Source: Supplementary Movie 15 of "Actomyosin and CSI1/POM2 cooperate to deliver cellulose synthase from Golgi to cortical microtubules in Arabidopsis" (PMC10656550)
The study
The authors film living Arabidopsis epidermal cells to follow how cellulose synthase (CesA) complexes, which make cellulose at the plasma membrane, travel inside the cell. They focus on small CesA-containing compartments near the cell cortex (SmaCCs/MASCs) and on STELLO (STL) proteins, which are found at the Golgi and at some of these compartments.

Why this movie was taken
It is a close-up time-lapse of a small compartment carrying both markers, in a plant expressing GFP-STL2 (green) and tdTomato-CesA6 (magenta); overlap looks white. Cells are, by the paper's default, in the basal region of 4-day-old dark-grown hypocotyls, where growth has ceased, with no stress treatment stated. Both markers also label the Golgi, seen in these cells as ring-shaped bodies. Single merged panel, spinning disk confocal. A yellow arrowhead is drawn in the file; the caption does not define it. The printed clock runs from 0 to 140 s, about 2 s per frame. Scale bar 1 µm.

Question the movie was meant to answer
How do the STL2 and CesA6 signals of a small compartment carrying both behave over time, and what becomes of the CesA6?

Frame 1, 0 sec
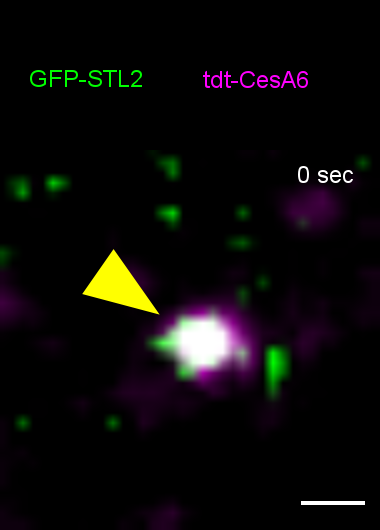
Cellulose synthase complexes are assembled in the Golgi with the help of STELLO proteins, then carried to the plasma membrane, where they spin cellulose into the wall. Small CesA compartments at the cortex lie somewhere along this traffic. In other work they have been linked to delivery of complexes to the membrane and to their internalisation, especially under stress, so a compartment's cargo alone does not reveal its direction. STL2 offers a clue: as a Golgi-resident protein, its presence suggests recent Golgi origin, and a compartment that matures for secretion would be expected to shed it while keeping CesA6. The movie can test whether the two proteins part, in what order, and whether CesA6 ends up in the membrane.

At the start, one compartment holds both proteins strongly, their signals coinciding in a compact body a little under 1 µm across, with CesA6 extending slightly beyond STL2 on one side. It lacks the ring shape of the Golgi in these cells, although near-saturated signal could hide a small lumen. Faint CesA6 patches nearby may be complexes in the plasma membrane or out-of-focus compartments; the scattered STL2 specks are mostly near the noise level. Nothing yet shows whether this compartment is moving, or whether it is delivering or retrieving CesA6.

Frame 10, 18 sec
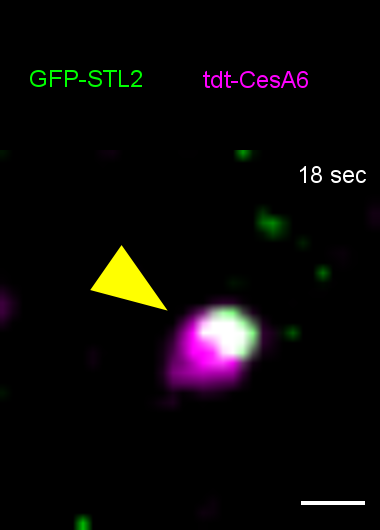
The compartment now seems to be sorting its cargo: CesA6 and STL2 no longer fill the same space. For the first 12 seconds it barely travels, and STL2 stays within the CesA6 body, sitting toward one side and then the other, as if the compartment turns or its domains rearrange. From 14 seconds it becomes polarised, with STL2 displaced about 0.2 µm from the CesA6 centre and a CesA6 margin exposed on the opposite side from the slight excess at the start. By 18 seconds that margin has grown into a CesA6-rich lobe almost free of STL2, reaching roughly half a micrometre beyond it.

Most STL2 remains in the body, so this is chiefly segregation within one body or between two touching ones, not yet shedding. Probably the membrane is separating a Golgi-protein domain from one carrying CesA6, an expected step before secretion. A second CesA6 compartment drifting alongside, or movement between the two channel exposures, could look similar, but CesA6 already favours the same side at 14 and 16 seconds, which makes a one-frame lag less likely. No CesA6 delivery to the plasma membrane is evident.

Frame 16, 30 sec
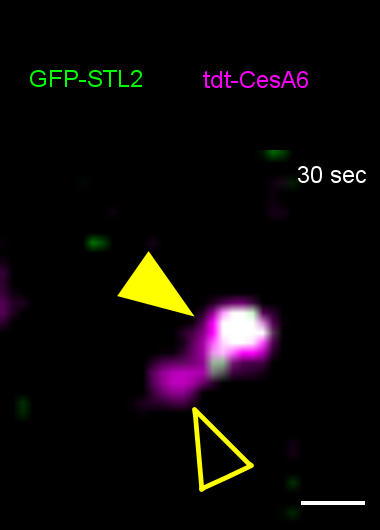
The compartment is now giving off part of its CesA6 in an extension that largely excludes STL2. A faint, thin tail emerges from the CesA6-rich side by 20 seconds, when the authors' open arrowhead first marks it; it reaches furthest at 22, then shortens and varies in shape. By 28–30 seconds it has gathered into a brighter bud, centred about 1.2 µm from the STL2-rich core and joined to the main body by a narrower neck. The main body keeps nearly all the STL2 and still holds abundant CesA6, so only a fraction of the cargo is being separated.

Persistence on the same side for 12 seconds makes a lag between channel exposures an unlikely explanation. After 22 seconds the bud does not advance; the main body begins to retreat from it, by about 0.3 µm by 30. Probably the CesA6-rich end is anchored at the cortex, perhaps on a microtubule or at the plasma membrane, and the parent pulls away while holding STL2 back. A weak STL2 patch near the neck at 28 and 30 seconds suggests that sorting is incomplete, though it is dim. A separate CesA6 vesicle touching the compartment remains possible. The bud has not detached, and its destination is unknown.

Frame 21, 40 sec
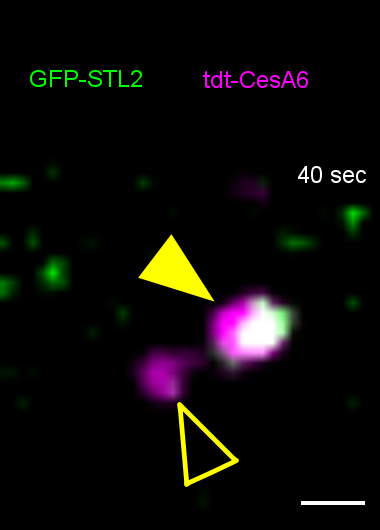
The compartment is close to releasing its CesA6 bud. The connection stays broad until 34 seconds, when the bud briefly dims and the main body's CesA6 domain bulges toward it. From 36 seconds the neck is reduced to a faint strand. By 40 seconds the centres are about 1.6 µm apart, up from roughly 1.2–1.3 µm, with the bud trailing a short CesA6 tail toward its parent. Both have shifted slightly in opposite directions, as expected if a tether is being stretched and thinned. A residual tubule too dim to detect could still join them, so scission is not proven.

The main body remains polarised: STL2 is concentrated mostly on the side away from the bud, while CesA6 without much STL2 faces it. Weak STL2 recurs near the neck's base, and the bud carries only faint, inconsistent traces. Probably STL2 is being retained at the exit site while CesA6 leaves. Much CesA6 remains behind, so this is partial export, and the bud's destination is still unknown.

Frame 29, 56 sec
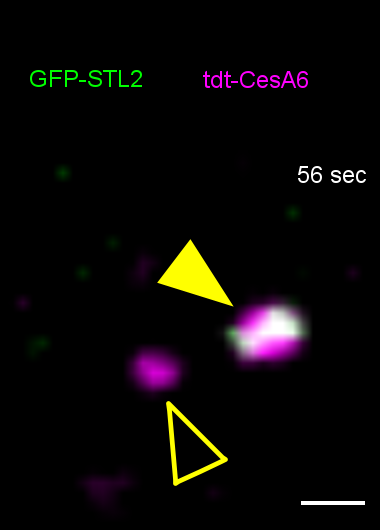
The compartment has now most likely released its CesA6 bud. A gap opens at 42 seconds, when only a faint stub on the bud still points toward the parent, and no link is visible from 44 through 56. This places scission near 42–44 seconds, though a very thin tether could go undetected. The centres separate to about 1.8–1.9 µm by 48 seconds and then hold there.

The bud, now a separate carrier, contains CesA6 with no sustained STL2. It stretches at 46–50 seconds, then becomes compact. It has moved only about 0.3 µm since the tail formed, while its parent has retreated by roughly 0.8 µm, so the parent has largely pulled away from anchored CesA6. Two readings fit: a carrier tethered at the cortex or cytoskeleton, or complexes being placed in the plasma membrane. In other work delivered complexes stay discrete, holding still for 60–90 seconds before moving steadily (PMC8745698), so a compact, static spot does not argue against delivery.

The parent keeps STL2 and much CesA6. By 54–56 seconds its STL2 no longer favours the side away from the carrier: it forms a band across the body, with CesA6-rich flanks. Probably the body has rotated or its domains have rearranged, so that earlier polarity was not fixed.

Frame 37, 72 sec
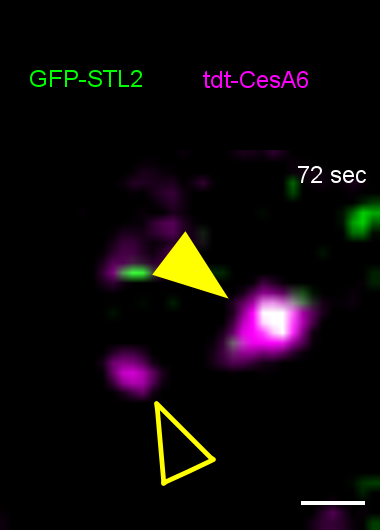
The released carrier now makes its first step away from its parent, still carrying CesA6 without sustained STL2. The two stay about 1.9 µm apart until 66 seconds, with the carrier moving only about 0.1 µm from 46 to 64. It then shifts by roughly 0.3 µm while the parent stays put, widening the gap to about 2.3 µm by 72 seconds. This supports scission, although faint CesA6 bridges at 60 and 64 seconds hint at a lingering thread; neither lasts more than a frame, and similar patches occur elsewhere. A step after a long pause could be a complex in the plasma membrane starting to move, or a tethered carrier slipping along the cytoskeleton. The carrier remains compact.

The parent still holds STL2, but less than at first: averaged over 48–70 seconds its displayed STL2 is about 40% below the first 22 seconds, while CesA6 is down by under a fifth. That could be slow shedding, but GFP bleaching or focus would also do it, and saturation hides CesA6 loss. At 58–62 and 66 seconds STL2 lies away from the carrier, but it fills more of the body at 64 and sits more centrally at 70, so its domains keep shifting. By 72 seconds a CesA6-rich point extends toward the carrier, perhaps beginning another tubule. Weak STL2 spots recur near there, but similar spots elsewhere make leakage uncertain.

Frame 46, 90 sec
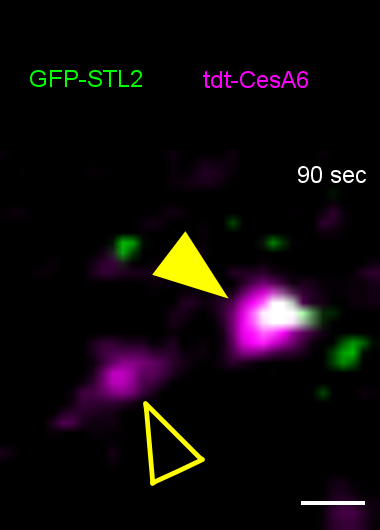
The released carrier is changing shape repeatedly, while its parent still holds STL2. It moves little until 80 seconds, then shifts slightly away, leaving the centres about 2.4 µm apart by 90 seconds. Its CesA6 lengthens to about 1.1 µm at 80–82 seconds, is compact again at 84, and from 86 to 90 spreads along an axis pointing roughly toward and away from the parent, with a faint tail on the far side bringing its length to about 2 µm. Elongation along its line of travel would fit a carrier stretched along the cytoskeleton, or several complexes beginning to part within the membrane, but a dim neighbouring compartment could overlap it. A bright core remains, so most of its CesA6 stays together; whether that core lies in the plasma membrane or just beneath cannot be told. One faint STL2 speck on it at 80 seconds does not persist.

The parent's CesA6 point retracted by 76 seconds, so it did not become a second tubule. STL2 shifts centrally at 78 and forms two patches at 88, but at 80, 84 and 90 it protrudes slightly past CesA6 on the side away from the carrier. This probably reflects continuing domain separation; no STL2-bearing vesicle is seen leaving.

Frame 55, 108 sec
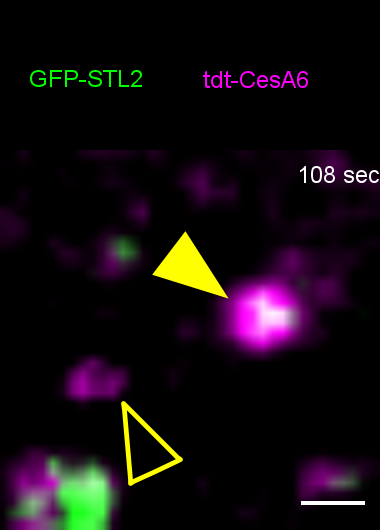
The released carrier now makes its longest run away from its parent, with its CesA6 only slightly fainter. The far-side tail seen at 90 seconds is nearly gone by 92 and the body is a smooth oval at 96–100, so that elongation was transient. After about 20 seconds of near standstill it steps about 0.3 µm between 98 and 100 seconds and keeps going in the same direction, bringing the centres to roughly 2.9 µm apart by 108. This run, close to 3 µm per minute, is several times faster than the 0.35–0.41 µm per minute of CesA6 complexes making cellulose in the membrane (PMC6161165). It better fits a tethered compartment shifting along the cytoskeleton, although the slower creep between steps is within reach of that speed. Its outline is irregular at 102–104, compact at 106 and flattened and uneven at 108, while its CesA6 averages about a fifth less than before. Loss of some complexes could do this, but so could a change of focus or bleaching.

The parent keeps STL2, mostly on the side away from the carrier, although it looks more enclosed by CesA6 at 108. Displayed STL2 is now about half its starting level with CesA6 little changed, which slow shedding or GFP bleaching could explain. A larger STL2-rich body with adjoining CesA6, probably a Golgi, moves in to within about 1 µm of the carrier, without visible contact.

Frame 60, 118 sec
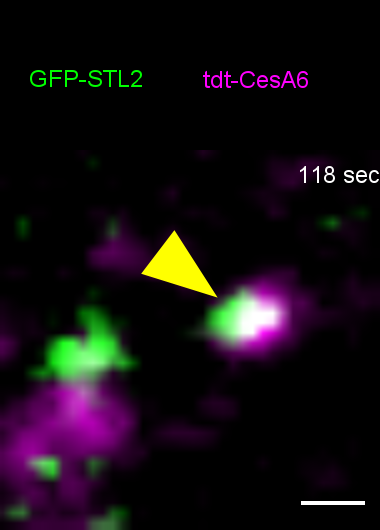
A passing Golgi now obscures the fate of the released CesA6 carrier. STL2 fills the larger body as a rounded mass with a slightly hollow centre at 112–114 seconds, supporting its identification as a Golgi, and the body shifts by about a micrometre per frame around 116, probably driven by actomyosin. The carrier stays at its edge, and by 116 a bright CesA6 spot lies near the carrier's last position, about 3 µm from the parent. If that is the carrier, its earlier dimming was not steady unloading, but Golgi CesA6 may contribute. By 118 broad CesA6 signal covers the site and no distinct carrier can be followed. Fusion with the Golgi, passage above or below it, and delivery to the membrane all remain possible.

The parent still holds both proteins. STL2 lies away from the carrier through 114, fills most of the body at 116, then protrudes on the opposite side at 118. Such a rapid reversal suggests rotation or domain rearrangement, though movement between channel exposures could exaggerate it.

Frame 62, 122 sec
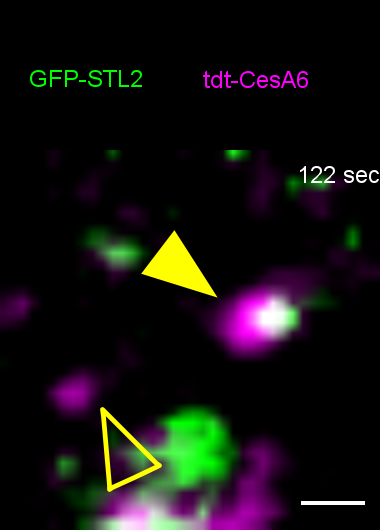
The released CesA6 carrier has probably outlasted its encounter with the Golgi. By 120 seconds a CesA6 patch lies at the Golgi's edge, partly overlapping STL2. At 122 it stands alone as a compact spot without detectable STL2, about 3.1 µm from the parent and in nearly the same place, while the Golgi has moved on. The open arrowhead, absent at 118 and 120, is back with its tip toward this spot, so the authors take it for the same body. Its position fits the carrier's outward course and argues against fusion with the Golgi. It does not argue against delivery, since complexes in the plasma membrane also persist as discrete spots. The carrier was lost from view at 118, however, so a different compartment, or CesA6 left behind by the Golgi, remains possible.

The Golgi travels just over a micrometre per frame, probably on actin, and shows a hollow STL2 ring at 120. At 122 CesA6 lies alongside it, and a second body carrying both proteins is nearby.

The parent still retains STL2, which returns from the carrier-facing side to the opposite side within 4 seconds, leaving CesA6 facing the carrier. The reversal at 118 was therefore brief.

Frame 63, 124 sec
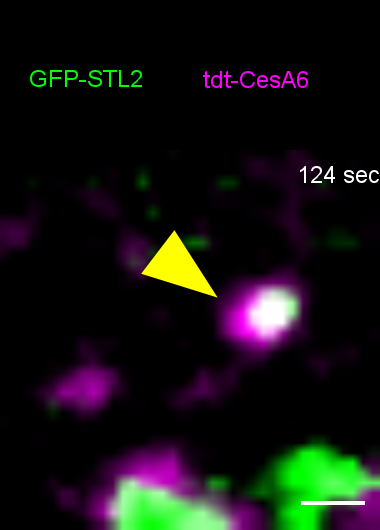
The CesA6 carrier persists for a second frame in nearly the same place, about 3.0 µm from its parent, while the Golgi bodies stream past. This makes CesA6 left behind by the Golgi, or a chance look-alike, somewhat less likely, though the break in tracking at 118 seconds remains. The carrier is broader, about 1 µm long, without sustained STL2; a faint speck at its edge is no stronger than background. It has probably flattened or stretched again, as it did earlier. Staying put while Golgi race by shows that it is held at the cortex, but not whether it lies in the plasma membrane or just beneath it.

If the STL2-rich Golgi seen at 122 is the one now below the parent, it travelled nearly 2 µm in 2 seconds, consistent with actomyosin transport. The second body shows abundant STL2 with CesA6 along one edge, perhaps separate Golgi regions, but at such speeds a lag between exposures could offset them.

The parent keeps its STL2 away from the carrier, now overlapping more of its CesA6. A faint CesA6 streak nearby is too weak to call a new tubule.

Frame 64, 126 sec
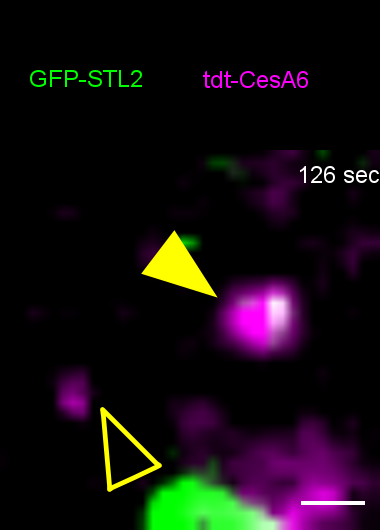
The parent compartment shows less STL2 than at any earlier point, while its CesA6 stays strong. STL2 had filled much of the body at 124 seconds; it is now a narrow, weaker strip on the side away from the carrier, with a faint trace along one edge, and CesA6 encloses it. This could be the start of the STL2 loss expected of a maturing compartment, but rotation or a focus change could hide STL2 for one frame. No STL2-bearing vesicle is seen leaving, so whether the drop lasts matters.

The CesA6 carrier has become compact again, roughly 0.4–0.6 µm across, and sits about 3.2 µm from its parent without detectable STL2. Its broadening at 124 was therefore transient. The open arrowhead, missing at 124, points to it again.

A Golgi well clear of the carrier has a small STL2-poor centre and CesA6 mainly along one flank. The faint CesA6 streak near the parent did not develop into a tubule.

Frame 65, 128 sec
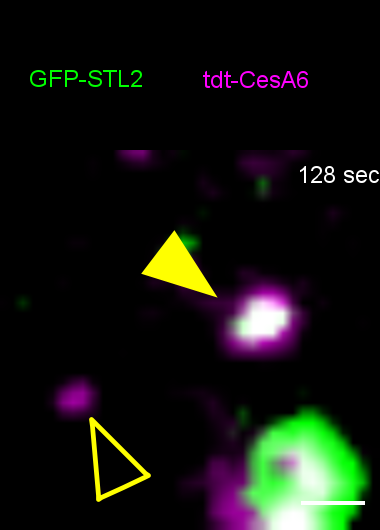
The parent compartment has not shed its STL2. The strip that had shrunk at 126 seconds now overlaps CesA6 through most of the body, with a CesA6-rich rim around it and slight STL2 excess toward the carrier. Recovery within 2 seconds argues against the start of maturation-linked loss suggested at 126. Rotation, domain rearrangement or a focus change is more likely, and the nearest Golgi remains about 0.8 µm away, with no visible contact to resupply STL2.

The CesA6 carrier stays compact, about 3.2 µm from its parent and without detectable STL2, so it is probably tethered or paused. The open arrowhead still points to it; the authors evidently follow the same spot, though that alone does not prove continuity through 118 seconds.

Another Golgi view shows an STL2 ring with CesA6 in its STL2-poor centre. It is either a second body or the earlier one moved by nearly 2 µm.

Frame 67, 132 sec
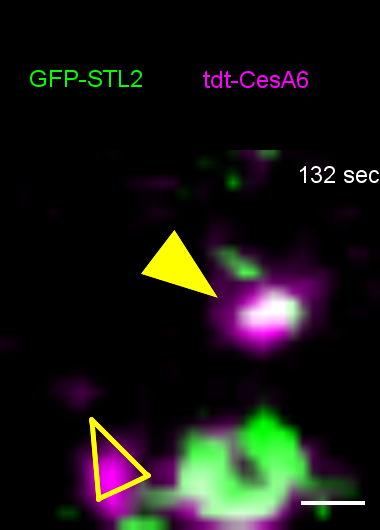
The released carrier is losing its concentrated CesA6 almost in place. Compact at 128 seconds, it becomes dimmer and irregular at 130 and only a faint patch at 132, about a third of its signal four seconds earlier, still about 3.2 µm from its parent and without STL2. General bleaching cannot explain so rapid a drop, and the parent's CesA6 does not fall with it, so a shift of the whole focal plane is unlikely. The carrier itself could have sunk out of focus. Delivery alone would not be expected to look like this: in other work complexes placed in the plasma membrane remain as discrete spots that then move steadily (PMC8745698). If it held several complexes, their dispersal could contribute.

A brighter CesA6 body without obvious STL2 now lies about 1.3 µm from that patch. It more likely came from the CesA6 seen at the Golgi's flank, since the Golgi ring is moving the same way, but a sudden jump by the carrier cannot be excluded.

The parent keeps STL2 mainly away from the carrier, with CesA6 along the other flank. An elongated STL2 patch, stronger than the usual specks, appears beside it at 132; whether this is STL2 leaving or a passing fragment is unclear.

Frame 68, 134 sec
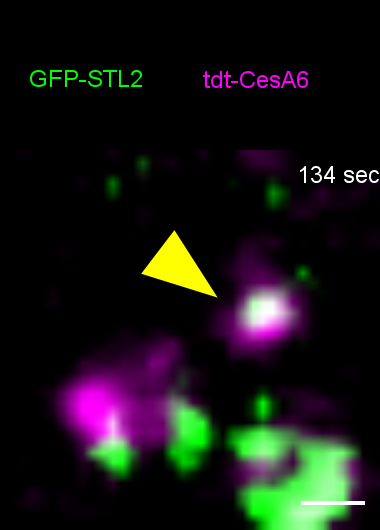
The spot where the released carrier faded is now occupied by a much brighter CesA6 body, so its fate is obscured again. This body lies 0.3–0.4 µm from the faint patch of 132 seconds and about 3 µm from the parent. The carrier could have returned to focus, which would mean that it had only slipped out of the plane. More likely, the neighbouring CesA6 body moved in: it and an STL2 patch beside it both appear displaced by about 1.2 µm in the same direction, now touching with slight overlap. They probably travel together as a small compartment or Golgi fragment. The larger Golgi shifts a different way, weakening my link between that CesA6 body and its motion. Diffuse CesA6 spreads toward a second STL2 patch, but blends with the newcomer and cannot be read as delivery to the plasma membrane.

The parent keeps its STL2, now more central, with CesA6 around it. The elongated STL2 patch beside it has gone, so lasting STL2 release remains unsupported.

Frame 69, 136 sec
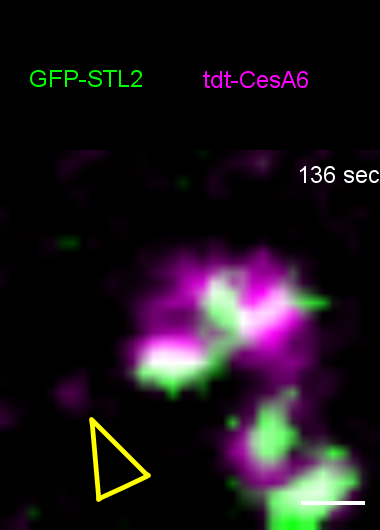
The released carrier has probably remained where it faded, with little CesA6 left in focus. The bright body covering that site at 134 seconds has gone, exposing a faint CesA6 patch without STL2 about 3.3 µm from the parent; the open arrowhead's sharp tip points to it, so the authors still take it for the same body. This supports a passing newcomer at 134 rather than the carrier regaining brightness. The patch is dimmer than nearby Golgi-associated CesA6 and brighter than most of the remaining background. It could be a few complexes left in the plasma membrane or a carrier slightly out of focus.

The newcomer probably moved about 1.4 µm toward the parent with its STL2 patch, now strongly overlapping CesA6. Such rapid joint travel fits a Golgi fragment or small compartment carried by actomyosin.

Another STL2 patch now abuts the parent, and an STL2 strand links it to the newcomer. The parent keeps CesA6 and overlapping STL2, but crowding blurs ownership of the signal, so neither fusion nor STL2 transfer can be inferred.

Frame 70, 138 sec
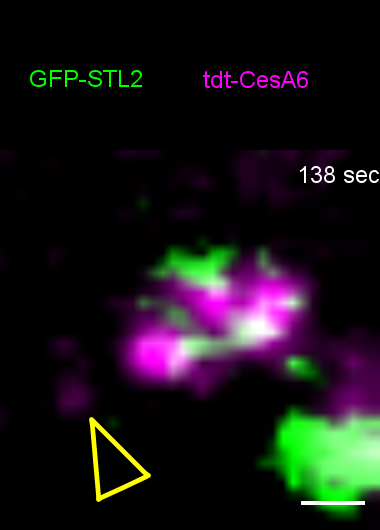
The CesA6 left at the released carrier's site is holding steady, so the steep loss seen by 132 seconds has neither reversed nor visibly continued. The patch remains dim, in place and without STL2, about 3.2–3.3 µm from the parent. That fits a few complexes remaining in the plasma membrane, but a carrier just out of focus would look the same. In other work CesA6 complexes in the membrane move about 0.35–0.41 µm per minute (PMC6161165), or near 0.01 µm in 2 seconds, so staying put cannot separate the two.

The newcomer has nearly stopped, moving only about 0.2 µm after its fast run, as if cortical tethering had replaced actomyosin transport. Its STL2 now lies on the parent-facing side, and an STL2 band still spans toward the parent. Two frames make a real contact more plausible, but overlap of crowded bodies could also produce it, so transfer is unproven. The parent keeps strong CesA6 and overlapping STL2; nearby Golgi bodies continue to rearrange.

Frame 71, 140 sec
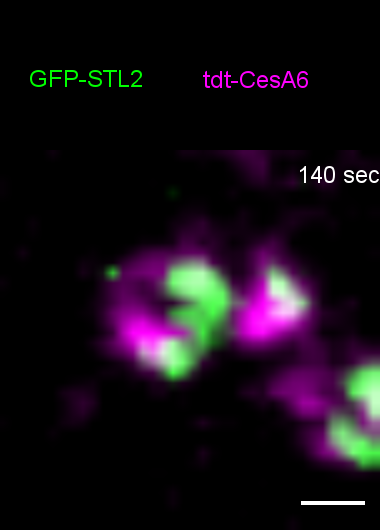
The parent compartment ends the movie still holding STL2, again on the side away from its released carrier, with CesA6 facing it. The STL2 band no longer spans to the newcomer, so apparent contact at 136–138 seconds was probably crowding rather than fusion or transfer. The newcomer's CesA6 now forms one side of a roughly 2 µm ring, with STL2 curving around the other. It is therefore better read as part of a Golgi whose two proteins occupy different regions than as a small compartment, though two overlapping bodies could mimic this.

At the carrier's site, a CesA6 patch remains without STL2, a little over 3 µm from the parent, but is barely above background. The carrier has not visibly recovered, and loss of focus remains possible, so its last seconds do not settle its fate.

Overall, the compartment left part of its CesA6 in an STL2-poor body that stayed anchored as the compartment backed away, then moved off by itself. The compartment retained STL2, though less than at first. This supports sorting toward secretion and is compatible with insertion of complexes into the plasma membrane, which the movie cannot prove without a membrane marker.

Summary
Cellulose synthase complexes are assembled in the Golgi with STELLO's help and then travel to the plasma membrane, so STL2 and CesA6 must part somewhere on that route. Here, one compartment held both proteins together at 0 s. From 14 s it was polarised, and by 18 s a CesA6-rich lobe extended beyond STL2. From 20 to 40 s, CesA6 formed a tail, then a bud on a thinning neck, and a gap opened at 42–44 s. Most of that separation came from the compartment backing away: from 20 to 66 s it moved about 0.8 µm, the CesA6 body less than 0.4 µm. The body held no sustained STL2. It then moved outward in two steps, at 66–72 and 98–112 s, while the parent stayed nearly still, and stopped about 3.2 µm away. Passing Golgi obscured it at 118 and 134 s. After 128 s its CesA6 faded in place, leaving a weak patch through 140 s. The parent retained abundant CesA6. Its STL2 fluctuated, and its displayed level fell to about half by 96–114 s, then partly recovered. Partial export of CesA6, with STL2 held back, fits best.

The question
The movie answers the first part well. The two signals coincide at 0 s, diverge by 14–18 s, and by 44 s some CesA6 occupies a separate STL2-poor body while STL2 stays with the parent. The slow STL2 decline could be shedding or GFP bleaching.

What becomes of the CesA6 is less certain. The caption calls this a single insertion of a cellulose synthase complex, and the open arrowhead marks the CesA6 body from 20 s, as the tail forms. In favour are its anchoring while the parent leaves, its lack of STL2, and a pause before it moves away; delivered complexes elsewhere stay still for 60–90 s, then move steadily as discrete spots (PMC8745698). Its creep between steps, about 0.3–0.4 µm per minute, matches CesA6 complexes in the membrane at 0.35–0.41 (PMC6161165). Against it, the two steps are faster, up to 3 µm per minute, so a cortical carrier that had not yet fused remains possible. The late fading is not evidence of delivery, and tracking broke at 118 s. Most CesA6 apparently remained in the parent.

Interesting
The CesA6 body averaged roughly 1 µm per minute after 46 s, in steps and pauses, while Golgi nearby moved up to about a micrometre or more in 2 seconds. It may be tethered to cortical microtubules and shielded from actomyosin streaming. The contrast is clear, the cause a guess. Imaging with a microtubule marker, and with oryzalin or latrunculin B, would test it; total internal reflection imaging would show whether it lies in the membrane.

The parent's STL2 domain repeatedly changed sides, including a reversal and return at 116–122 s. Its membrane domains may be dynamic, or the whole body may rotate. I am moderately sure that the change is real, but not of its mechanism. Simultaneous two-channel, super-resolved volumes would distinguish these and exclude exposure lag.

CesA6 and STL2 occupied different parts of a ring-like body at 140 s. Golgi rings in the authors' Supplementary Movie 2 show similar separate arcs, including one that hardly moves, so exposure lag need not be the cause. Golgi may sort the two before small compartments form. Confidence is moderate, because two bodies could overlap here. Imaging with cis-, trans-Golgi and trans-Golgi network markers, or correlative electron microscopy, would test this.

